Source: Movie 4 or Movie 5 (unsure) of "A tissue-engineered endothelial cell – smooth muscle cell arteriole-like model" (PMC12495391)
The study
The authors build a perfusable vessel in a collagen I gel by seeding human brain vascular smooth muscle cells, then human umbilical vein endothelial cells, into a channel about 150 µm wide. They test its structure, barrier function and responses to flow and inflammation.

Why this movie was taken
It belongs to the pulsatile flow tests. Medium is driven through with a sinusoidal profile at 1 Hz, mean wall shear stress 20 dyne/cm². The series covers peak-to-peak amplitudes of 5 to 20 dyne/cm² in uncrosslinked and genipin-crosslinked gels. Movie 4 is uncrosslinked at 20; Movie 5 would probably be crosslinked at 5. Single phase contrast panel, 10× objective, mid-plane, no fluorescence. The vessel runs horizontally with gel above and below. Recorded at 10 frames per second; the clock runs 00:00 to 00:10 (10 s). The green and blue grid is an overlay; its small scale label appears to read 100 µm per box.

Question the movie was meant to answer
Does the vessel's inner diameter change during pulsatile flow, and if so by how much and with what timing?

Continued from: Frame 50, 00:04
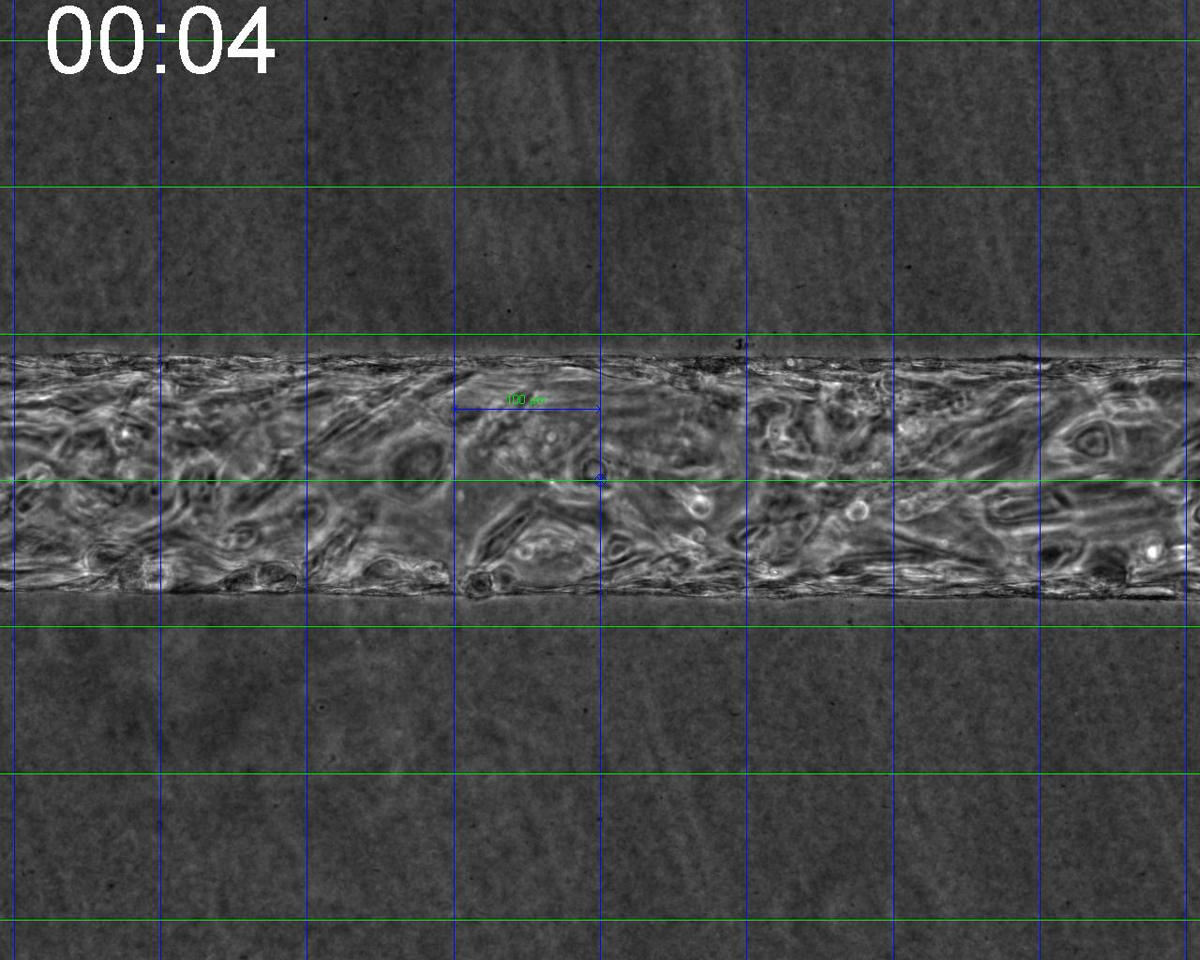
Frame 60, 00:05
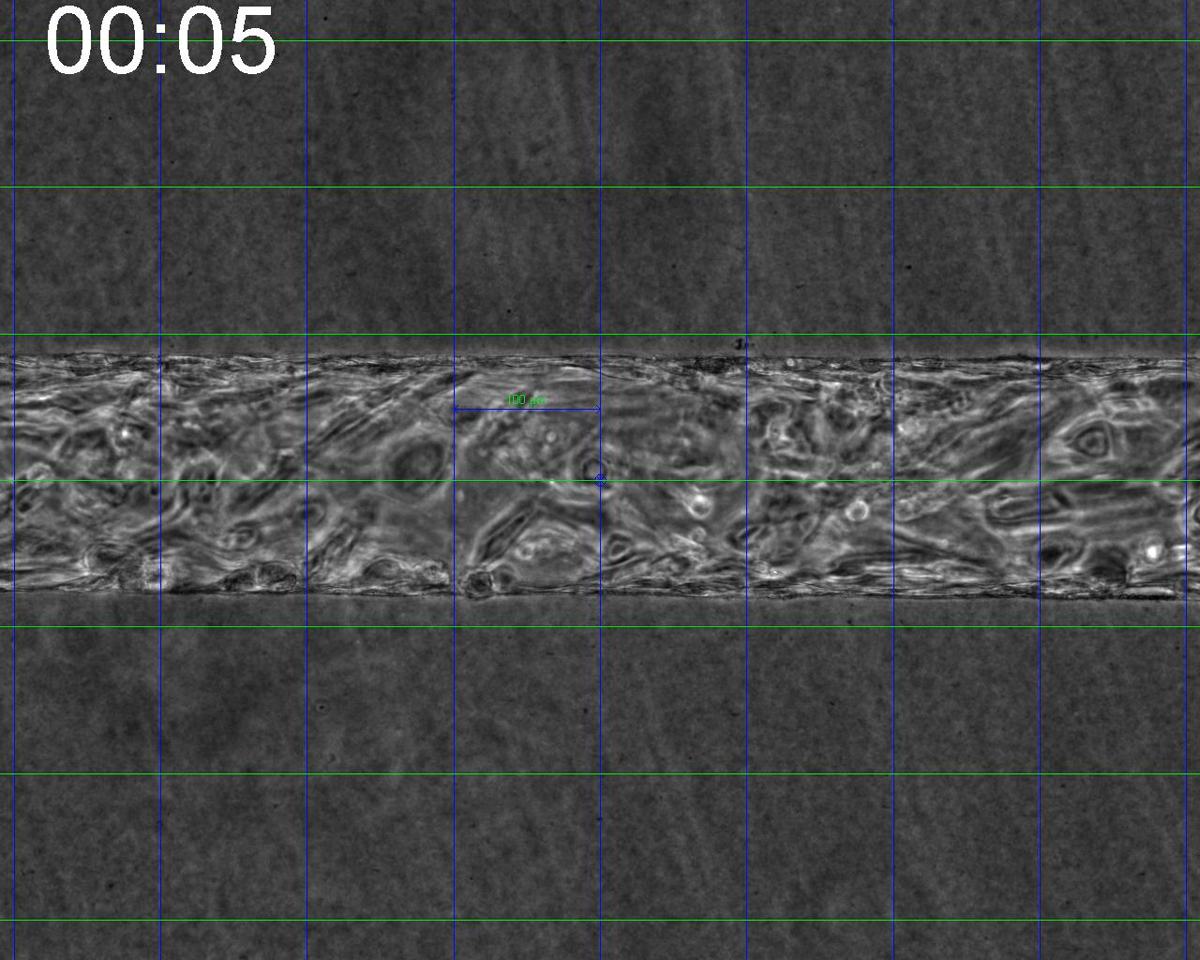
The vessel stretches and recoils through one more beat, widest about 5.7 s into the recording, with a swing of about 0.6 to 0.7 µm and no lasting change in mean width.

The pulsing is shared by the whole visible vessel but is not quite uniform. Width changes by about 0.76 µm near one end of the field and 0.56 µm near the other, a fall of roughly a quarter over some 0.7 mm. Pressure falling downstream could produce this, as could stiffer gel at one end; flow direction cannot be read here, so this is a guess. Neither wall bulges at a single point, including where rounded cells interrupt the flattened layers, so there is no sign of a weak spot in the gel or of lining peeling from it.

Cells on the faces move apart less the nearer they lie to the midline, as expected when a round tube widens and its near and far surfaces move mainly in depth. The domed cell continues its slow shift, while most spread cells keep their neighbours.

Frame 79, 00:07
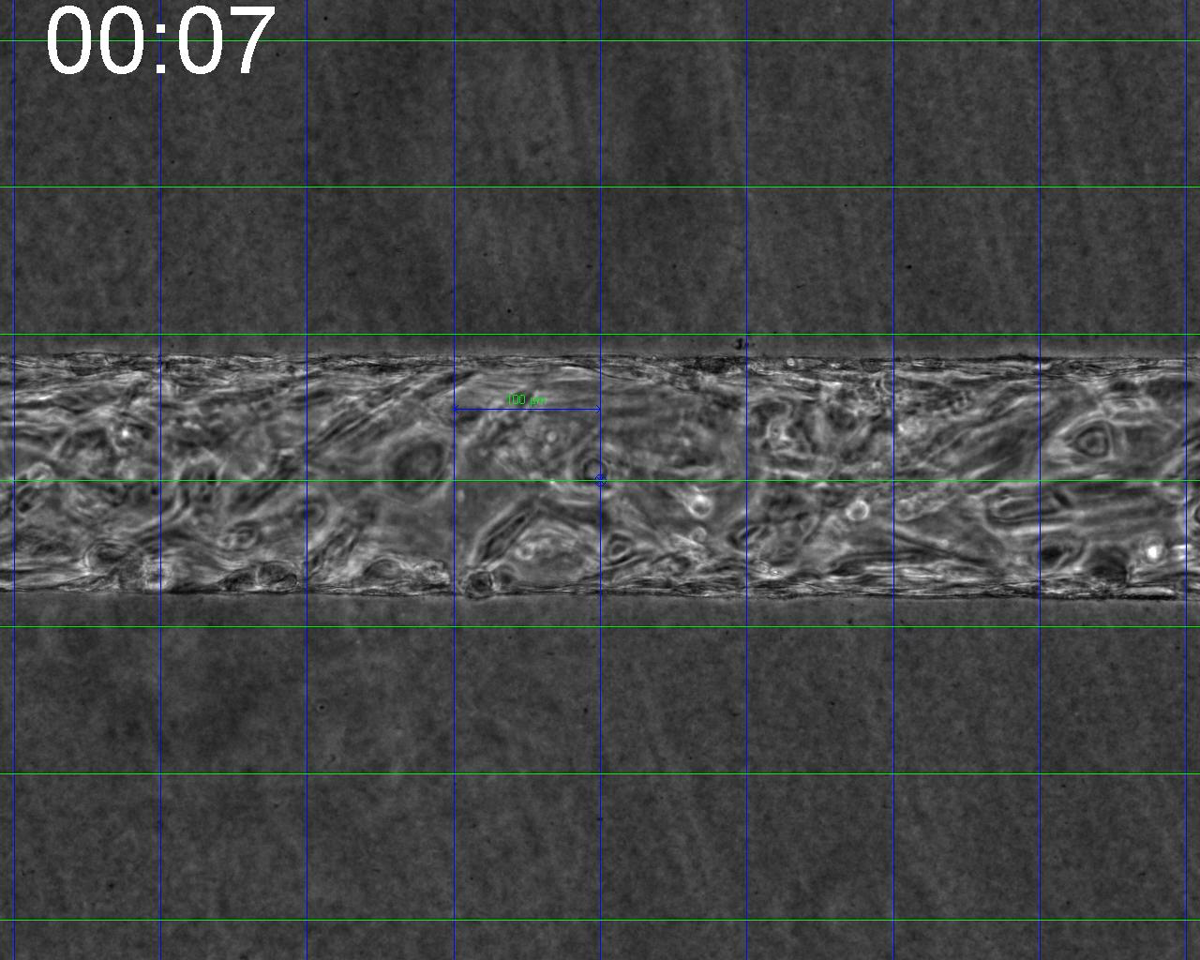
The vessel pulses through two more beats, widest about 6.7 and 7.7 s into the recording, with the swing still near 0.7 µm. The stretch neither grows nor fades, so the gel shows no softening and the smooth muscle no stiffening that can be resolved.

The surrounding collagen moves with the wall. Gel on each side is pushed outward and springs back in time with it, by roughly two thirds of the wall's movement, and also shuttles along the axis with the vessel. Wall and gel therefore remain mechanically joined, and the load spreads into the gel instead of stopping at the cell layer.

The domed cell on one wall moves faster here, by around half a micrometre along the wall, in one direction and without returning each beat. Slow cell movement or loosening under flow would both fit. The many cells lying oblique to the axis keep their orientation. In cultured endothelium, alignment with flow takes hours, and is slower on collagen [PMC3164210], so this says nothing about whether the cells sense shear.

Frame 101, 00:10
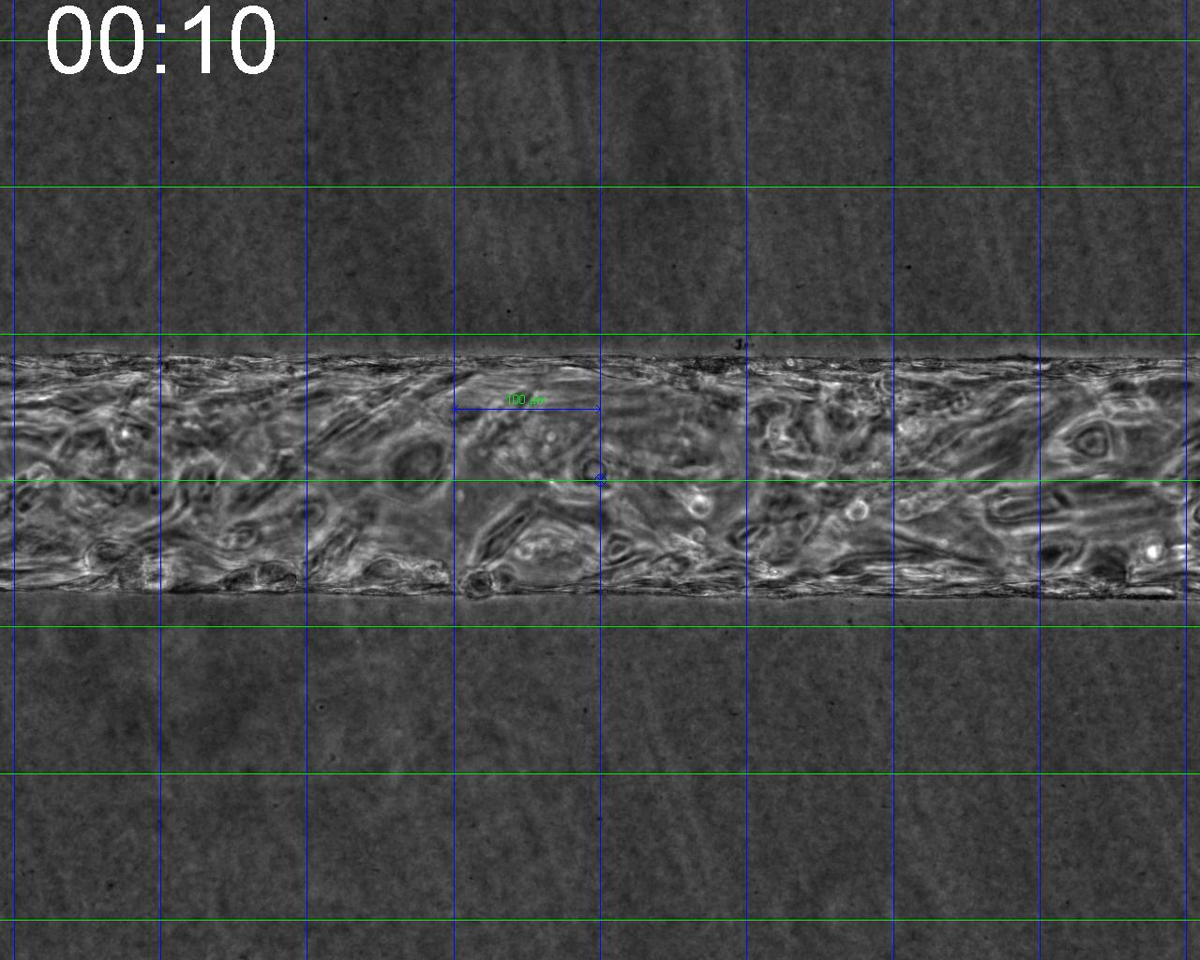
The vessel ends the recording still pulsing, after about ten beats of regular stretch and recoil at 1.0 Hz. For the movie's question, the outer width changes by about 0.7 µm per beat, or 0.4%, and the inner side of the cell layer by about the same. The vessel is narrowest about 0.3 s and widest about 0.7 s into each one-second cycle of the recording, so widening and narrowing take nearly equal times; without a pressure or pump trace, the lag behind the driving pulse is unknown. Mean width has stayed within about 0.2 µm, with no outward creep.

This swing concerns only the oscillating part of the load. If mean flow was already running, its steady pressure may have widened the tube before recording, and collagen, which generally stiffens under strain, would then yield less to each added pulse. A small pulse in crosslinked gel would fit. Ten seconds is too short to judge smooth muscle tone.

The domed cell has moved about 1 µm along its wall since the start and now has a visibly altered outline, unlike the quiet cells around it.

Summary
This arteriole-like tube has endothelial cells inside smooth muscle, with collagen bearing much of the load. From 00:00 to 00:10 it stretches and recoils about once per second for ten beats. Its outer width is about 165 µm, and the walls move apart and together by about 0.7 µm, or 0.4%, too little to see by eye. The rhythm and the full recovery within each beat point to passive distension by the pressure pulse, because smooth muscle tone generally changes over seconds to minutes. Mean width stays within about 0.2 µm, so there is no outward creep. The gel moves outward with the wall, and vessel and gel also shuttle together along the axis. The faint 1 Hz flicker in the kymograph is this same pulsing, carrying cell texture back and forth past the sampled line. One domed cell on the wall also changes slowly and does not return to its starting form. Ten seconds is too short to judge tone.

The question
The movie answers yes: the diameter changes during pulsatile flow, by a small amount. The outer width swings by 0.6 to 0.7 µm per beat at 1.0 Hz, and the inner part of the side-on cell layers swings by about the same; the lumen edge itself is not sharply resolved. The vessel is narrowest near 0.3 s and widest near 0.7 s of each one-second cycle of the recording. The lag behind pressure cannot be given, because no pump or pressure signal is shown. Two later recordings of this same vessel swing more, about 0.8 and 1.4 µm, while a different, wider vessel with cells sprouting into its gel, in the preceding recordings, swings roughly 20 to 26 µm. With the file order, this makes a small pulse in crosslinked gel (Movie 5) the likely identity, but the movie does not state it. In other work, microvessels in genipin-crosslinked collagen widened about 6% when transmural pressure was tripled, against 18% in softer gel [PMC6764995].

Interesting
First, the swing falls by about a quarter along the visible 0.7 mm, from 0.76 to 0.56 µm. I am moderately confident, since the later recordings of this vessel show the same trend. Pressure lost downstream or uneven gel stiffness could explain it. Reversing the flow would separate these.

Second, vessel and gel shuttle along the axis by about 0.8 µm at 1 Hz, a quarter beat out of step with the widening. Because the gel shares most of this, it is probably tugging on the whole preparation and not shear on the lining alone. Beads in the gel and a pump trace would test this.

Third, a domed cell on one wall shifts by about 1 µm over 10 s in one direction, and several other cells change more faintly, while neighbouring areas stay constant. It may be crawling, rounding or loosening; focus drift is less likely because the change is local. Annexin V and membrane labels, with stepwise increases in shear, would distinguish these. Many spread cells also lie oblique to the axis; VE-cadherin and smooth muscle actin staining would show which type they are.

